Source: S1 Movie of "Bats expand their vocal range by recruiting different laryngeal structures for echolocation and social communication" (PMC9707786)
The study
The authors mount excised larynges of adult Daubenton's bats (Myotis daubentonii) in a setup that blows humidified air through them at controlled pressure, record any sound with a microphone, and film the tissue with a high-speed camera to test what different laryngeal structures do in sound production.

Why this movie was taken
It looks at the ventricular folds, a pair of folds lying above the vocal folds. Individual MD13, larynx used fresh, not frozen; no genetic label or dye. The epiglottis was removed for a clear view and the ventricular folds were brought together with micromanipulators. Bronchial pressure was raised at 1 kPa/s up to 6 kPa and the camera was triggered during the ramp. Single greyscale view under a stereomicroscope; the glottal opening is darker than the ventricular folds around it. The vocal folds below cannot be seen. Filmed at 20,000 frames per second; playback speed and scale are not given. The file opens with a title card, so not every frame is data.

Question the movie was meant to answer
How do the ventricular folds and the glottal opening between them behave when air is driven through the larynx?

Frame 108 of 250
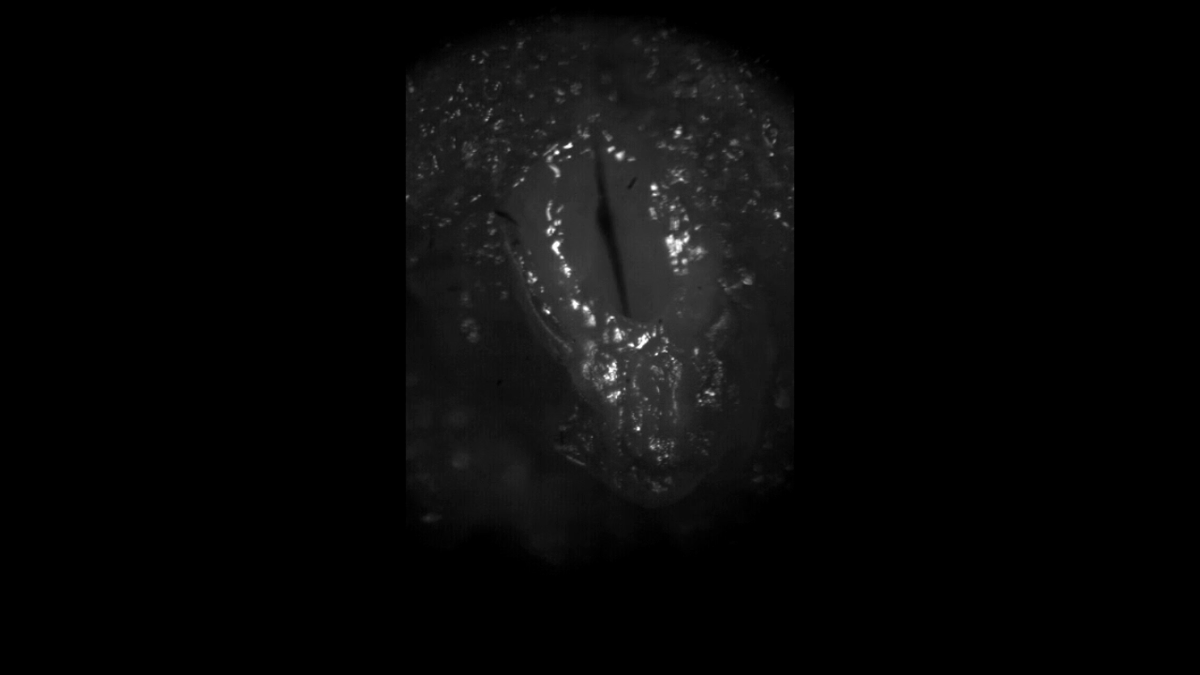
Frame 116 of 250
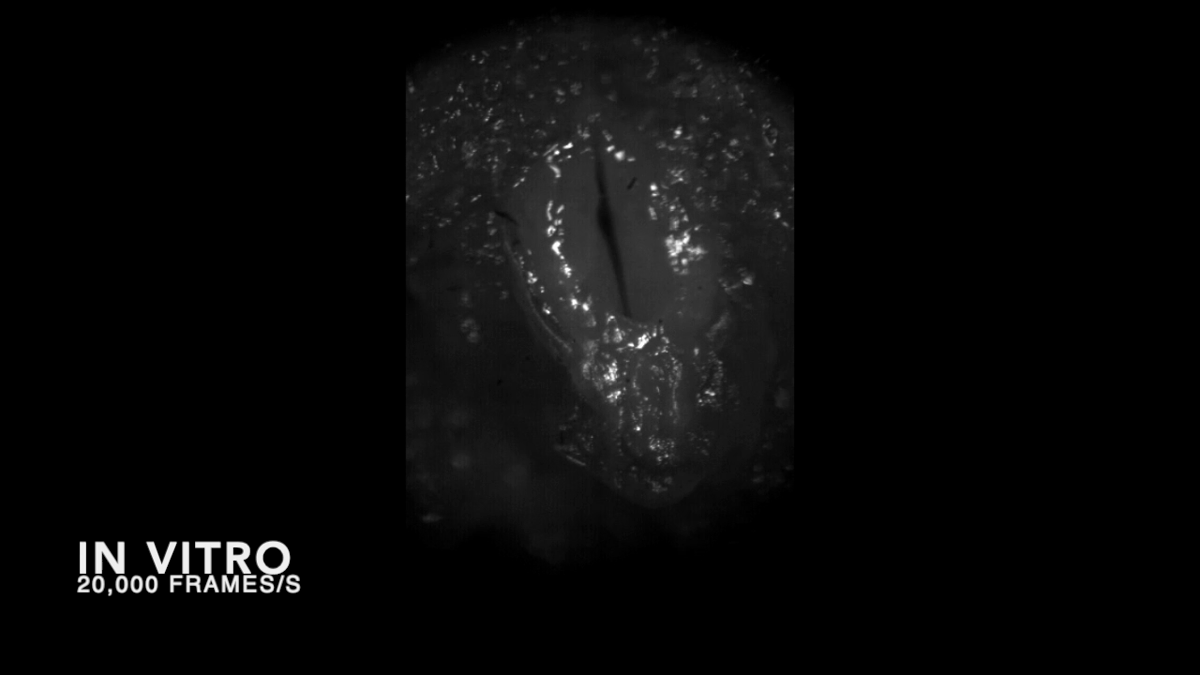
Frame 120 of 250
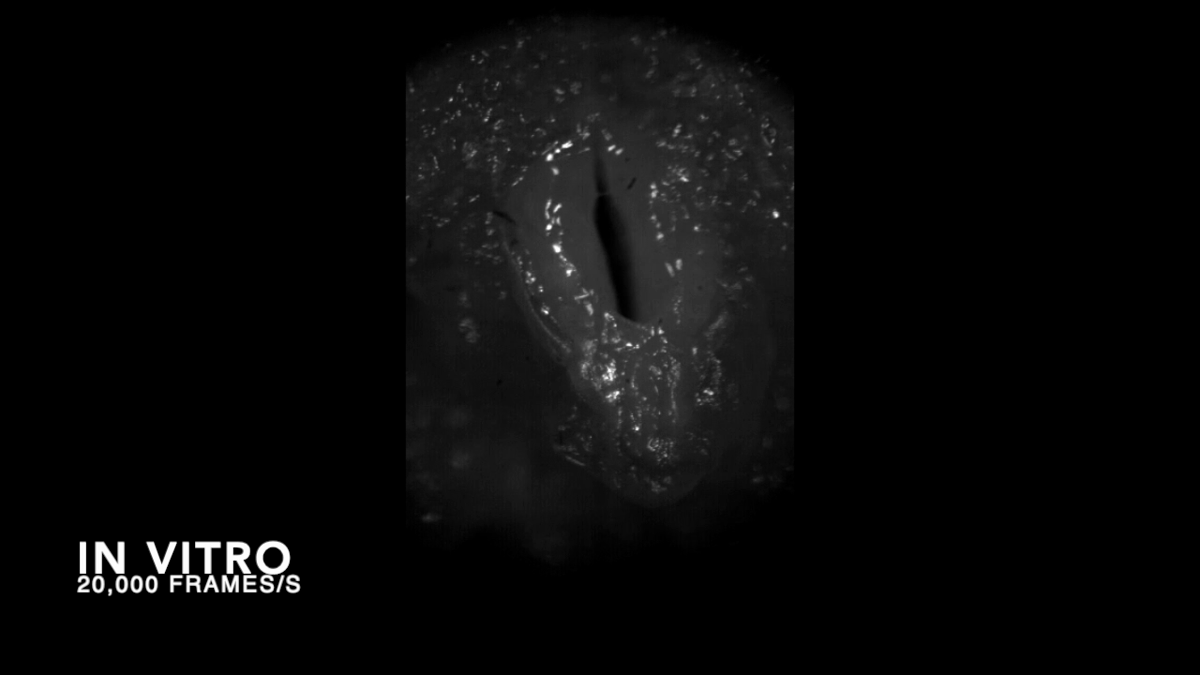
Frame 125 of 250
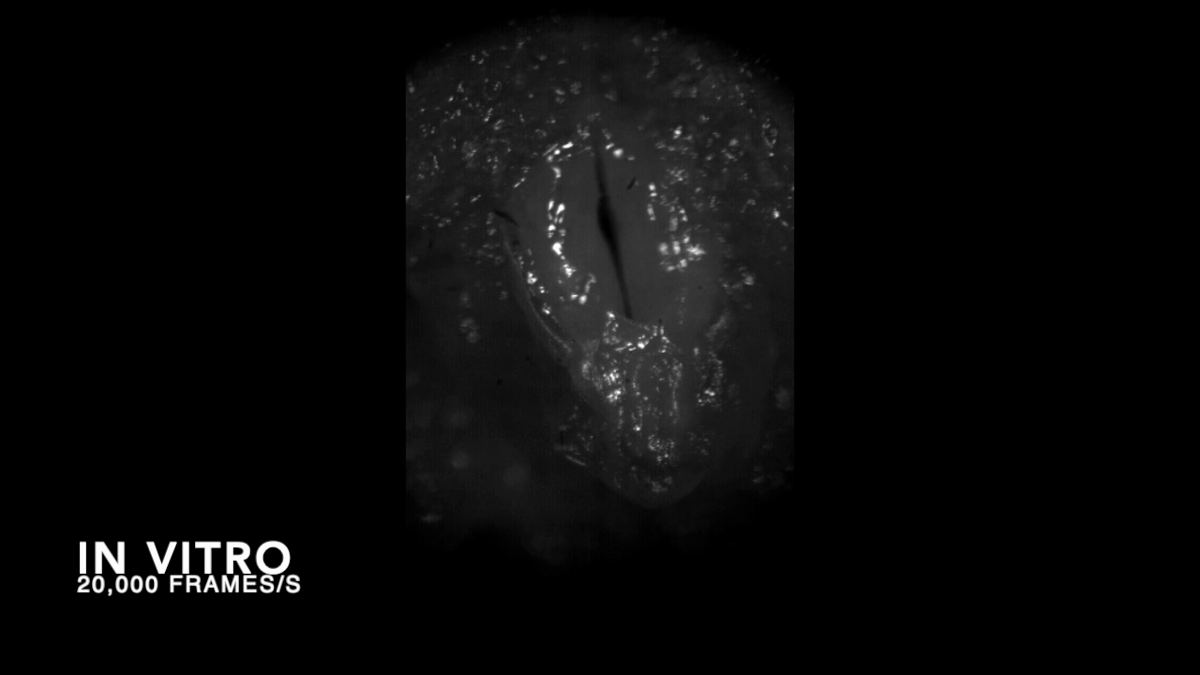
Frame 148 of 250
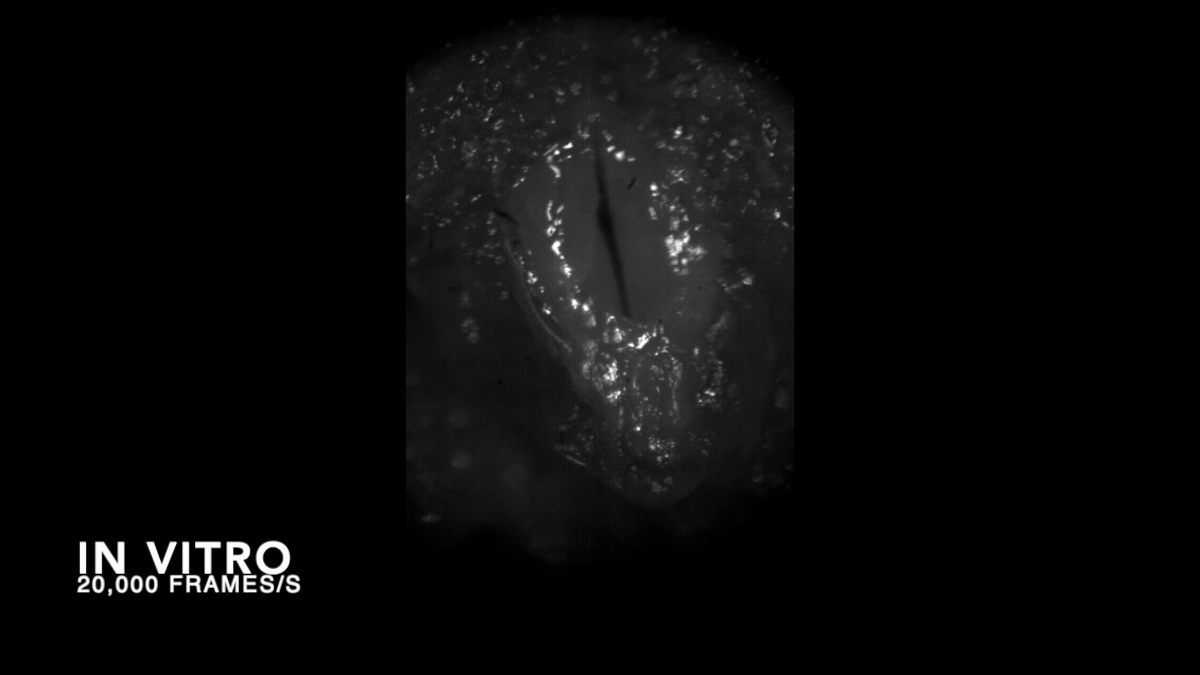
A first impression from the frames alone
Possible mucosal wave travelling outward over the fold after each closure. Frames: the glints on this flank pass through a repeating order. They form a compact row parallel to the edge during closing (frames 122, 154, 178), a cluster with an outward extension near the narrowest moment (116, 179, 211), and an outward-spread star as the folds begin to part (125, 141, 173). In mid-opening (103) an isolated outer glint remains while the inner cluster has faded. A glint farther out is clear in narrow-gap frames (108, 163, 179) and faint in wide-gap frames (96, 120). Established: vocal folds carry a mucosal wave across a pliable surface layer. Inference: the ventricular fold may have a similar loose cover, which the notes' simple tilting of the whole body does not capture.

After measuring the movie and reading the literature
Bat ventricular folds do more than hinge
In one bat larynx, light reflections on both ventricular folds were spread more widely while the gap opened than while it closed, so the folds do not simply tilt in step with the gap, but the film cannot show whether a wave runs across them.

First, what is missing. A mucosal wave is shown by following skin points or surface height across the fold. No reliable skin marker could be tracked here and depth is not recorded, so the wave reading cannot be settled from this file.

What is seen is real. The journal video drops one frame in six (S2's counter also skips). After correction, about 21 cycles at about 2.1 kHz repeat closely. The glints on the right flank form a compact row during closing, a cluster with an outward arm just before narrowest, and a star just after, as the first reader said.

The boldest claim I keep is that the folds do not tilt simply in step with the gap. At similar total gap, glint spread is nearly twice as large on opening as on closing in 2 of 2 folds of one larynx. A fixed lag could rescue a single tilt if every glint measure mirrored about one moment. On the right they do not; on the left the case is weaker (series in a check, compared by reading). A mirror-in-time test agrees, but sliding can also fail it and blurring weakens it on the right, so I do not rest on it. I put the need for more than one lagged tilt at 80%.

Evidence on an outward wave is mixed, and the proposed timing is wrong: glints shift outward while the gap closes and return inward on opening. Outward glint order is marginal on the right (p=0.027, one of three tests) and absent on the left. Plain shading near the edge lags outward in 4 of 4 right rows, which simulated passive sliding does not give, but in only 2 of 4 left rows when the edge is followed. On the right the lag levels off or reverses in 3 of 4 rows and keeps rising in one. Two standing motions out of phase, such as sliding plus rocking, fit this best (53%); a travelling wave is 22%; rigid wobble about two axes is untested.

The paper measures only the gap (Fig 2b-c; text). The nearest paper, on human vocal folds, already shows out-of-phase components and a wave with tracked markers. What remains is a modest new case on a ventricular fold, a structure described in humans as unlayered. The deciding test is raw video with surface markers or OCT, plus histology, in more larynges.

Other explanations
1. Outward mucosal wave in a loose cover (about 22%). For: right diffuse lag, 4 of 4 rows, not given by passive sliding; right-core phase about 0.3 to 0.5 from 49 to 73 px. At a rough, uncalibrated 5-6 um/px this is about 1.5 m/s, within the 0.5-4 m/s favourable for human vocal folds. Against: the outward shift is during closing, not after closure, and reverses on opening; edge-following lag in only 2 of 4 left rows; no left glint order; the 33-41 px glints peak latest (mostly near 0.70-0.75), and one right glint at 82 px peaks at 0.0.
2. Rigid wobble about two axes (about 13%). For: gives non-retracing glints and looping paths. Against: spread doubling and a hollow ring suggest changing curvature, though facets on bumpy wet skin could do this. Not tested, not excluded.
3. One tilt with a fixed lag (about 10%; in step with the gap, about 1%). Against: mirror test leaves 0.76 (right) and 0.72 (left) of variance against noise 0.001-0.002. But the test is weak: one synthetic motion plus 2 px sliding scores 0.49-0.66, and blurring drops the right residual to 0.59, 0.39 and 0.22 (left 0.55-0.71).
4. Encoding artefact (about 2%): drops and glitches corrected, pattern phase-locked throughout. A moving liquid film may contribute to the glints under any account.

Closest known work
Nearest: PMC11505270 (opened, passages): human vocal folds ex vivo, 3D; leading component 53-74% of energy, second 29-68% of the first, inferior-to-superior phase delay. Same kind: out-of-phase components and a wave. Left as new: an opening-versus-closing difference on the surface of a bat ventricular fold, in one larynx and without depth data.
PMC9707786 (source, opened): same film; gap width only.
PMC8374544 (opened, passages): OCT of human vocal folds, surface velocity in space and time; the measurement missing here.
PMC9533394 (opened, passages): theory, mucosal wave of order 1 m/s in vocal folds.
PMC12344453 (opened, passages): metal singer; ventricular folds vibrate in vivo, and are described as glands and fat lacking a layered composition; no surface phase in what I read.
PMC10864409 (opened, passages): lemur vestibular vocal folds; layered silicone models, edge kymograms only.
The literature searches found no paper measuring surface phase on a ventricular fold, but they reach only open titles and abstracts.

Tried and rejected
Dark specks as skin markers: two methods disagreed (speck at 661,321 peaked at 0.057 in a check, 0.479), so no skin trajectory is claimed. Outer persistent glints: displacement phase shows no order with distance. Mirror test as proof: rejected after the synthetic and blur controls. Outward glint order on the left: failed. Edge-following lag on the left: 2 of 4 rows. Passive sliding as cause of the right diffuse lag: rejected by simulation. Glint loop direction as a rigidity test, and spread matched on each fold's own edge position: not run.

